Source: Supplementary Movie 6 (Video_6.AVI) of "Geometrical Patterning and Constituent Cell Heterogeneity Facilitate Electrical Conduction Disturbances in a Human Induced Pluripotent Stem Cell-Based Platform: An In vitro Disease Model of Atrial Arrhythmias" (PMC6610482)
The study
The authors grow flat sheets of atrial-like cardiomyocytes, made from human induced pluripotent stem cells (201B7) with all-trans retinoic acid, in silicone moulds of different shapes, with or without human atrial fibroblasts. They pace the sheets and map electrical activity, as a simplified model of the junction between pulmonary veins and left atrium.

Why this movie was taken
It should show a narrow isthmus mould (strand 1 to 2 mm wide opening abruptly into a circular area of 6 mm radius) with cardiomyocytes alone, paced at a constant 7 Hz. By design the pacing electrode is in another area, left of the recorded field, and the strand enters from the left. Cells carry the voltage dye FluoVolt; blebbistatin stops contraction. Grey is the dye-loaded preparation; the coloured overlay is presumably the processed voltage signal, but its scale is not stated. Single panel, field about 5.8 x 4.8 mm (about 30 µm per pixel). Recorded at 5 or 10 ms per frame; playback timing is not stated and many frames repeat.

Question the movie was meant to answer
Where and how does electrical activity travel across the field during this pacing, and is it the same from beat to beat?

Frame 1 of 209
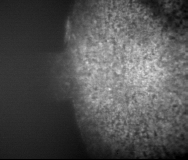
The sheet is a continuous layer of human iPSC-derived, atrial-like cardiomyocytes, moulded so that a strand about 1.4 mm wide opens abruptly into a broad chamber, a stand-in for a pulmonary vein joining the left atrium. In such cells, sodium current, with some calcium current, drives the upstroke; gap junctions pass current to resting neighbours, and potassium currents then repolarise the membrane. Blebbistatin uncouples contraction, so FluoVolt changes should mainly report membrane voltage.

The mouth is the vulnerable point. A few strand cells must supply current to many chamber cells, a source-sink mismatch that bends the wavefront and slows or blocks it. Pacing at 7 Hz leaves only about 143 ms per beat, so incomplete sodium-channel recovery would reduce the source further. The experiment asks whether each beat crosses the mouth and spreads the same way; without added fibroblasts, geometry and rate are the main imposed stresses.

No processed voltage signal lies over the tissue now, so no wave is detectable, probably an interval between activations, although subthreshold activity cannot be excluded. Dye-loaded cells fill the chamber densely but unevenly, whereas the strand is dim, through sparser cells, weaker loading or poorer illumination, so activity there may be harder to detect.

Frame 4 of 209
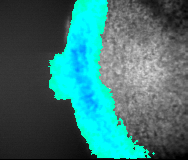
An activation has reached the mouth and is recruiting the chamber. Probably, cells at the expansion reached sodium-channel threshold and then fed current to resting neighbours through gap junctions. The processed signal first appears as a patch straddling the mouth, then spreads both ways along the chamber wall to the edges of the field, while advancing less far into the chamber. The front opposite the mouth lags slightly behind its flanks, so this is not a simple semicircle expanding from the opening.

Source-sink loading could slow the centre, but uneven coupling or excitability, or display thresholding and smoothing, could give the same shape. The earliest cells show the greatest progression in the signal, consistent with a continuing upstroke, and none has visibly recovered.

The outer strand becomes visible after the mouth, probably because its weak signal crosses threshold late. Left-to-right entry fits the pacing site but is not resolved here, and one beat cannot show repeatability.

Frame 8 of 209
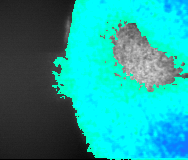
The activation takes the chamber from its periphery inward, not as a fan opening from the mouth. Cells opposite the mouth recruit their neighbours slowly but steadily, about 0.2 mm per frame, whereas just above the mouth's level the front stops altogether. The lower flank runs ahead along the chamber edge, then turns inward; activation later appears along the upper side, and the two arms close around a still-inactive central island.

Because the field shows only part of the chamber, the upper arm may have re-entered from outside it. Sink loading opposite the mouth could explain the lag, with the flanks finding easier paths through better-coupled or more excitable cells. However, the late island holds the most brightly loaded cells, so if the signal is normalised to resting fluorescence, a smaller fractional change there could exaggerate the delay.

Near the mouth the signal has weakened while the lower far chamber is now strongest, consistent with early cells repolarising as potassium currents take over. The strand's signal also frays, but it is too weak to time its recovery.

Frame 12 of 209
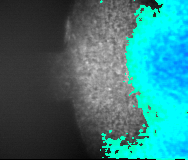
The chamber has split into recovered tissue near the mouth and still-active tissue farther in. Near the mouth the signal breaks up first around the strand, the upper wall and the island's near margin, then clears over most of the near chamber, leaving the lower wall active. Repolarising potassium currents probably drive this as inward current wanes. Weakly activated cells opposite the mouth lose signal before some longer-active wall cells, so recovery does not simply retrace activation.

The two arms finish filling the island's far side, but not all of it: a core band of only about 0.5 mm², on the upper-wall side of the midline, shows no clear signal throughout. From there the far activity's edge holds almost still while its interior strengthens. Local conduction block is plausible, either from weak drive there or because cells on the near side remained refractory, but subthreshold signal in brightly loaded cells could look the same. If the near cells regain excitability first, the far activity could re-excite them, though no return wave is visible yet.

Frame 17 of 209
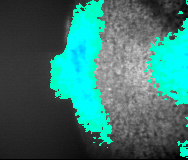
A second activation has begun at the mouth before the far chamber has recovered from the first. The new signal appears just inside the mouth, strongest toward its upper corner, then spreads along both walls and advances only a short way inward, with no bulge opposite the opening. This broadly repeats the first beat, and a spacing of about 14 frames would fit 7 Hz if each frame is 10 ms. The strand again fills in late, probably because its signal is weak.

Meanwhile the far cells repolarise: their signal weakens and retreats from the lower wall and both flanks, leaving mainly a tongue on the midline. It never invades the quiet band, so these frames show no return wave re-exciting the near chamber. The new beat therefore more likely entered through the strand, though that entry is unresolved. Ahead of it lie the previously silent core and, beyond, cells probably still refractory, conditions that could make this front slow or fail.

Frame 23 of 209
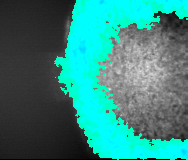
The second activation bypasses the chamber's centre and travels around its edge, much as the first did. Wall cells keep recruiting their neighbours, and both arms reach the far side of the field, the lower slightly ahead. The upper arm now extends continuously from the mouth region, so it need not have re-entered from outside. Opposite the mouth, the front advances about 0.3 mm, stalls, and its edge then falls back as nearby cells weaken, the picture expected if drive there dies out before propagating.

The far cells' first-beat signal fades almost to nothing by mid-interval, yet the centre still does not advance, so collision with that activity is not what stops it. Nearly all the central cells had fired in the first beat, though weakly, so refractoriness is possible. Cells just ahead of the stall had lost that signal about 10 frames earlier, a longer rest than the 5 or 6 frames after which wall cells fired again, so it is a weaker explanation there than deeper in. In what looks like the same sheet, recorded with beats about 15 frames apart, the front crosses this region on alternate beats. The centre's failure is therefore probably rate-dependent: incomplete recovery and source-sink loading may act together, although normalisation could still mask small signals. Near the mouth, the signal peaks then declines and the strand frays, consistent with early repolarisation.

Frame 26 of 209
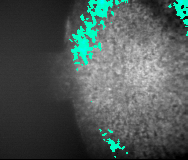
The second activation ends without invading the far chamber, unlike the first, so the response differs from beat to beat. Cells in the two far corners of the field still recruit a few inward neighbours at first. Both corner patches then separate from the near band; the lower one vanishes and the upper one stalls and fragments. The centre stays silent throughout.

The far cells had only just lost their first-beat signal when this wave approached. Incomplete recovery of sodium channels there, combined with a weak source in the narrow arms, probably let the wave die out. This would resemble 2:1 conduction, but one pair of beats cannot establish it, and activity may continue outside the field.

Meanwhile the near cells repolarise. The strand clears first, then the band thins from both its wall and inner sides and breaks near the lower mouth, leaving only fragments, mostly along the upper wall. With no far activity left at the midline, these cells have no visible source of re-excitation.

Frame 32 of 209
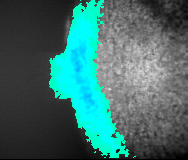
A third activation has entered a chamber that had fallen completely silent. Almost every trace of the second beat disappears first, so no visible cells could have re-excited the mouth. The new signal starts as a patch at the mouth's upper corner, with specks in the strand at the same time, then joins across the mouth. This strengthens the case for entry through the strand and weakens the impression that the strand always lights late. The start comes about 14 frames after the previous one, again fitting 7 Hz at 10 ms per frame.

Recruitment is again strongly directional. In the last frame step the lower arm gains about 1.2 mm along the wall, while the edge opposite the mouth gains only about 0.25 mm. Wall cells therefore still pass excitation on far more readily than central cells.

The far cells skipped the second beat, so their sodium channels have probably had longer to recover. If conduction there is 2:1, this wave should reach them.

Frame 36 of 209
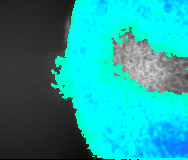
The third activation invades the far chamber that the second failed to capture, as 2:1 conduction there would predict. Both arms follow the wall to the far side of the field, the lower about one frame ahead, then turn inward and close on a narrowing midline island. The mouth region has responded to all three beats and the far cells to the first and third, so the block looks rate-dependent rather than fixed. The skipped beat probably let far sodium channels recover. Far lower cells now give the strongest signal, which fits a fuller action potential, though amplitude depends on normalisation.

Extra rest has not abolished the delay opposite the mouth. That edge gains only about 0.2 mm per frame, and just above the mouth's level it stops, while the far flanks move inward by 0.5 mm or more per frame. Source-sink loading probably contributes, but not as a fixed barrier: in what looks like the same sheet at slightly slower pacing, the front opposite the mouth advances about 0.4 to 0.5 mm per frame on captured beats. Marginal recovery at this rate may weaken the drive.

Near-mouth cells have peaked and are weakening, and the strand frays, consistent with early repolarisation.

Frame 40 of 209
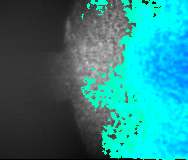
The third activation captures almost the whole visible chamber, including most of the core, so the central cells are excitable rather than permanently silent. The two arms close about 1.1 mm of far midline within a single frame step, leaving broken quiet specks nearer the mouth that mostly fill by the next frame. The core is therefore taken mainly from the flanks, while the front opposite the mouth barely advances. This favours weak drive through the expansion over inexcitable tissue.

Repolarisation follows at once. A gap opens just inside the stalled front, in weakly activated cells, then spreads to the upper wall; the strand clears and weak signal lingers on the lower side. The strongest signal shifts to the far midline, where the arms met last.

Recovered near cells now border active far cells, yet that boundary moves little and no return wave appears. If the next beat comes on schedule, it will probably meet far cells still refractory, repeating the second beat's block.

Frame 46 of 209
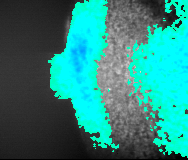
A fourth activation has entered on schedule while the far chamber is still depolarised, recreating the setting in which the second beat failed. It begins as specks at the mouth's upper corner about 14 frames after the third beat began, then fills the mouth and much of the strand within one frame. Roughly 1.4 mm of silent tissue first separates it from the main far activity, so fresh input through the strand is far likelier than re-excitation by the far cells. The bias toward the wall persists: in the last step the lower arm gains about 1 mm, the edge opposite the mouth only about 0.25 mm.

Far cells meanwhile begin to repolarise in roughly the order they were activated: both flanks thin while the midline, where the third beat's arms met last, stays fully active. Their signal nevertheless outlasts the near cells' recovery, probably because they fired later, perhaps with longer action potentials. Sodium channels there should still be largely inactivated. The outcome is undecided: the new front has not met that region.

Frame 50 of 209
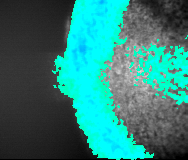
The fourth activation is slowing as it runs in behind the recovering far cells, as expected of a front meeting tissue whose sodium channels have only partly recovered. The lower arm quickly reaches the edge of the field, then gains only about 0.5 mm along it over the next three frames, far below its earlier pace of 1 mm per frame. The upper arm's inward edge likewise stops gaining by the end.

Far cells repolarise ahead of it: both flanks clear, leaving a fragmenting midline tongue where the third beat's arms met last. Cleared flanks need not be excitable yet, because sodium channels recover after the voltage falls.

Opposite the mouth, the front gains about 0.3 mm, stalls, then frays. It comes within about 0.3 mm of the tongue, with scattered weak signal closer still, but the two never merge. Re-excitation by the far cells is therefore not seen, and running into their incompletely recovered tail may help stop this front. Near cells have peaked and are weakening, and strand signal retreats. This increasingly resembles the second beat, but far block is not yet established.

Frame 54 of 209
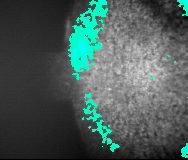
The fourth activation reaches the far edge but does not recapture the visible far chamber, closely repeating the second beat. The slowing I described in the lower arm was temporary: it gains about 1 mm along the wall in one frame step to reach the far lower corner, perhaps because cells ahead had just regained excitability. That patch detaches from the near band and shrinks, while a far upper patch appears two frames after the lower one and is still growing. The centre stays silent as the third beat's midline tongue fades to specks.

Two captures alternating with two failures make 2:1 far conduction likelier, probably through incomplete sodium-channel recovery, though the upper patch's fate is undecided.

Repolarisation also alternates. The strand clears and the band breaks at the lower mouth, with upper-wall cells holding the strongest signal, as after the second beat; after beats one and three, signal lingered on the lower side. The change is mainly in the upper wall, where signal lasted about 7, 10 and 7 frames on the first three beats and is again outlasting the lower wall; lower-wall durations barely change. Out-of-phase alternation of action-potential duration is a plausible reading. In other work it makes refractoriness uneven and can break waves into re-entry (PMC3877395).

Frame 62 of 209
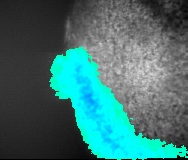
The fifth activation breaks the two-armed pattern: it blocks toward the upper wall and runs only along the lower one. The fourth beat first dies out, its far upper patch vanishing without invading the chamber, so that beat failed in the visible far region. After a silent gap, the strand and mouth fire on schedule, about 15 frames after the fourth beat's first specks. The lower arm then recruits wall cells at 1 mm per frame or more and reaches the far edge, while the upper edge stays almost fixed at the mouth's upper corner.

Upper-wall cells were the last near the mouth to lose the fourth beat's signal, so their sodium channels had probably recovered least, favouring unidirectional block. Yet the third beat conducted there after a similar sequence, so recovery must be marginal.

This asymmetry is a known condition for re-entry: if the lower wave circles the chamber, it could return through the now-rested upper wall. No return is visible yet, and far capture remains undecided.

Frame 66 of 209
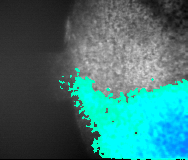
The fifth activation captures the lower far chamber, as 2:1 far conduction predicted, but from one side only, so its front swings like an arm around the chamber's centre. Cells at the far edge recruit neighbours up toward the midline at a steady 0.5 mm or so per frame (about 5 cm/s if frames are 10 ms). About 1 to 1.5 mm inside the mouth, the edge barely moves, probably a functional pivot where weak drive stalls the front. Its far side is now turning past that pivot toward the upper chamber.

Behind it, cells recover in sequence: signal retreats from the upper mouth, the strand fragments and the lower wall frays, while the strongest signal moves to the far lower corner, consistent with potassium currents repolarising earlier-activated cells.

The upper chamber stayed silent on this beat, strengthening the case for unidirectional block and giving its sodium channels time to recover. A return through the upper wall is therefore possible, but re-entry is unproven. The next paced beat, due in about seven frames, could collide with or pre-empt it.

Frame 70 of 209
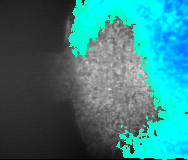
The return I could only call possible is now visible: the fifth activation has turned through the far chamber and comes back along the upper wall toward the mouth. Far cells recruit neighbours to the upper edge of the field first. Then, mostly in the last frame step, upper-wall cells fire over about 1.7 mm, ending near the mouth's upper corner while the strand and mouth stay silent. A paced wave from the strand is therefore unlikely; the wave probably travelled partly outside the field, though a hidden focus cannot be excluded. The rested upper wall supports the earlier idea of unidirectional block.

Meanwhile the midline front stalls, so the pivot I placed near the mouth is better seen as a broad, weakly driven core.

Cells at the mouth and lower wall have lost their signal for only a few frames. Whether their sodium channels have recovered decides if the wave re-enters, blocks or meets the imminent paced beat. The loop is not yet closed, so sustained re-entry is unproven.

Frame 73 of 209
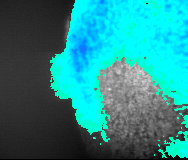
The fifth activation's returning wave crosses the mouth and re-enters the lower wall, completing a visible circuit around the quiet core, provided it really connected beyond the field. Upper-wall cells recruit the mouth in order: the upper corner and upper strand fire first, then the lower mouth, then the lower wall, at a nearly steady 0.8 to 1 mm per frame. The strand fills from its upper side, continuous with this front, suggesting backward invasion. However, the next paced beat is due now and also tends to appear at the upper corner, so fusion with it cannot be excluded.

The lower-wall cells had evidently regained enough sodium current to fire. Ahead, the far lower cells are still repolarising and their signal shrinks as the front comes on, so about 1.6 mm of quiet tissue still separates them, probably partly excitable. The core's upper part fills, but the near edge hardly moves inward, so weak central drive still helps separate the limbs. One turn does not establish sustained re-entry.

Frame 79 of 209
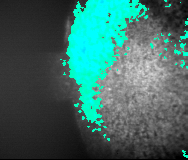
The returning wave runs down the lower wall to the field edge and then nearly stalls, so a second turn is not established. Lower-wall cells recruit neighbours over at least 0.5 mm in the first frame step, but spread inward along the edge slows from about 0.4 mm in the next to 0.1 or 0.2 mm. Specks in the silent far lower corner at the end could be this wave arriving from outside the field, but are too few to prove it.

Recovery does not follow activation order. The lowest wall cells lose signal after only about five frames, against seven to nine on earlier beats, while upper-wall cells that fired earlier stay active. Upper cells had rested about 15 frames, which fits a longer action potential (restitution). Lower cells had rested about five, hardly less than before earlier beats, so short rest alone does not explain their brief signal; a weak wave losing current to quiet neighbours, or weak dye signal, could contribute.

The far upper chamber and the gap above the core repolarise almost completely, leaving potentially re-excitable tissue. The strand clears without a separate new activation, so the paced beat probably fused with the returning wave or blocked in the strand.

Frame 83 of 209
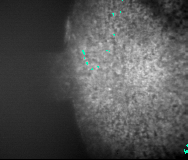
The returning wave is dying out, so the re-entry I suspected at the fifth beat completes one visible turn but not a second. Lower-wall cells finish repolarising first. The band over the upper wall and mouth then fades in place over about three frames, leaving specks mainly just inside the mouth's upper corner. That broad thinning, with no moving edge, points to repolarisation rather than new conduction.

The far lower corner shows why the circuit fails. The specks I doubted grow over two frames to a patch about 0.5 mm across, so the wave probably reached there by a route outside the field. Yet the patch then advances no further and has nearly gone two frames later, like beats two and four. Far cells had repolarised only shortly before, so too little sodium current had probably recovered to support a weak, narrow source. Activity beyond the field could still return.

The chamber is almost silent. At the spacing seen so far, the next paced beat is due in about four frames; it should meet better-rested far cells.

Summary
Atrial-like cardiomyocytes relay excitation through inward current and gap junctions, then repolarise. At the strand's mouth, few cells must drive many, and 7 Hz leaves little recovery time. The notes cover frames 1–83 of 209; this summary also covers the rest. First signals at the mouth come about 14 frames apart, matching 7 Hz at 10 ms per frame.

Four activations began at the mouth near frames 2, 16, 30 and 44 and spread mainly along the walls. Beats one and three captured the far chamber (frames 8–12 and 36–40); beats two and four mostly failed there (frames 23–26 and 50–57), probably from incomplete sodium-channel recovery.

The fifth, beginning near frame 59, blocked toward the upper wall and ran along the lower wall. It captured the far chamber (frame 66), returned along the upper wall (frame 70) and crossed the mouth (frame 73): one apparent re-entrant turn, partly outside the field. It then stalled, and by frame 83 the chamber was almost silent.

Later beats vary further. A beat at frame 87 lost its upper arm, captured the far chamber from below and returned along the upper wall (frame 100), but died near the lower mouth. Beats at 115 and 144 captured nearly the whole field, including the centre. One at 130 excited only strand and mouth. The beat at 159 again ran only along the lower wall; its wave then circled, reaching the mouth near frames 171, 187 and 201, and died by 208.

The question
Answered for the visible field. Activity most likely enters through the strand, appears at the mouth and travels around the chamber edge, with slow advance opposite the opening. It is not the same from beat to beat: four alternating beats consistent with 2:1 far conduction (frames 2–57), one-sided block with return (frames 59–83 and 87–113), full capture (115 and 144), block at the mouth (130–134) and about three apparent turns (159–206).

The weak strand signal leaves entry poorly resolved, part of the circuit lies outside the field, and the overlay scale is unknown. The returning waves near frames 73, 171, 187 and 201 reach the mouth about when a paced beat is due, so self-sustained re-entry cannot be separated from fusion with pacing.

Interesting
1. Central failure depends on rate. In what looks like the same sheet (Video 5), with beats about 15.4 frames apart, the centre fires on alternate beats and its front advances 0.4–0.5 mm per frame, about twice the speed here. In this movie a long pause before frame 144 also lets the centre fill completely. Incomplete recovery adding to source-sink loading fits better than fixed poor coupling. Confidence: moderate, because the pacing rate of that recording is inferred. Test: map central block while stepping the rate, and stain connexins and cell alignment.

2. Upper-wall signal alternates, about 7, 10, 7 and 9 frames on beats one to four, while lower-wall durations barely change, and one-sided block follows on beat five. Discordant alternans, which can cause wavebreak and re-entry in other work (PMC3877395), may set the block's direction. Confidence: low to moderate, since beat three conducted there after a similar sequence. Test: measure action potential duration and refractory period on both walls with timed extra stimuli.

3. When the fifth beat's wave returned, the lowest wall cells signalled for only about five frames (seven to nine before), although their rest was hardly shorter than usual. Upper cells, rested about 15 frames, stayed active longer. Restitution may explain the upper wall; a weak wave losing current to its neighbours may explain the lower. Confidence: low to moderate. Test: measure restitution curves, then alter repolarising potassium current while mapping the whole chamber.

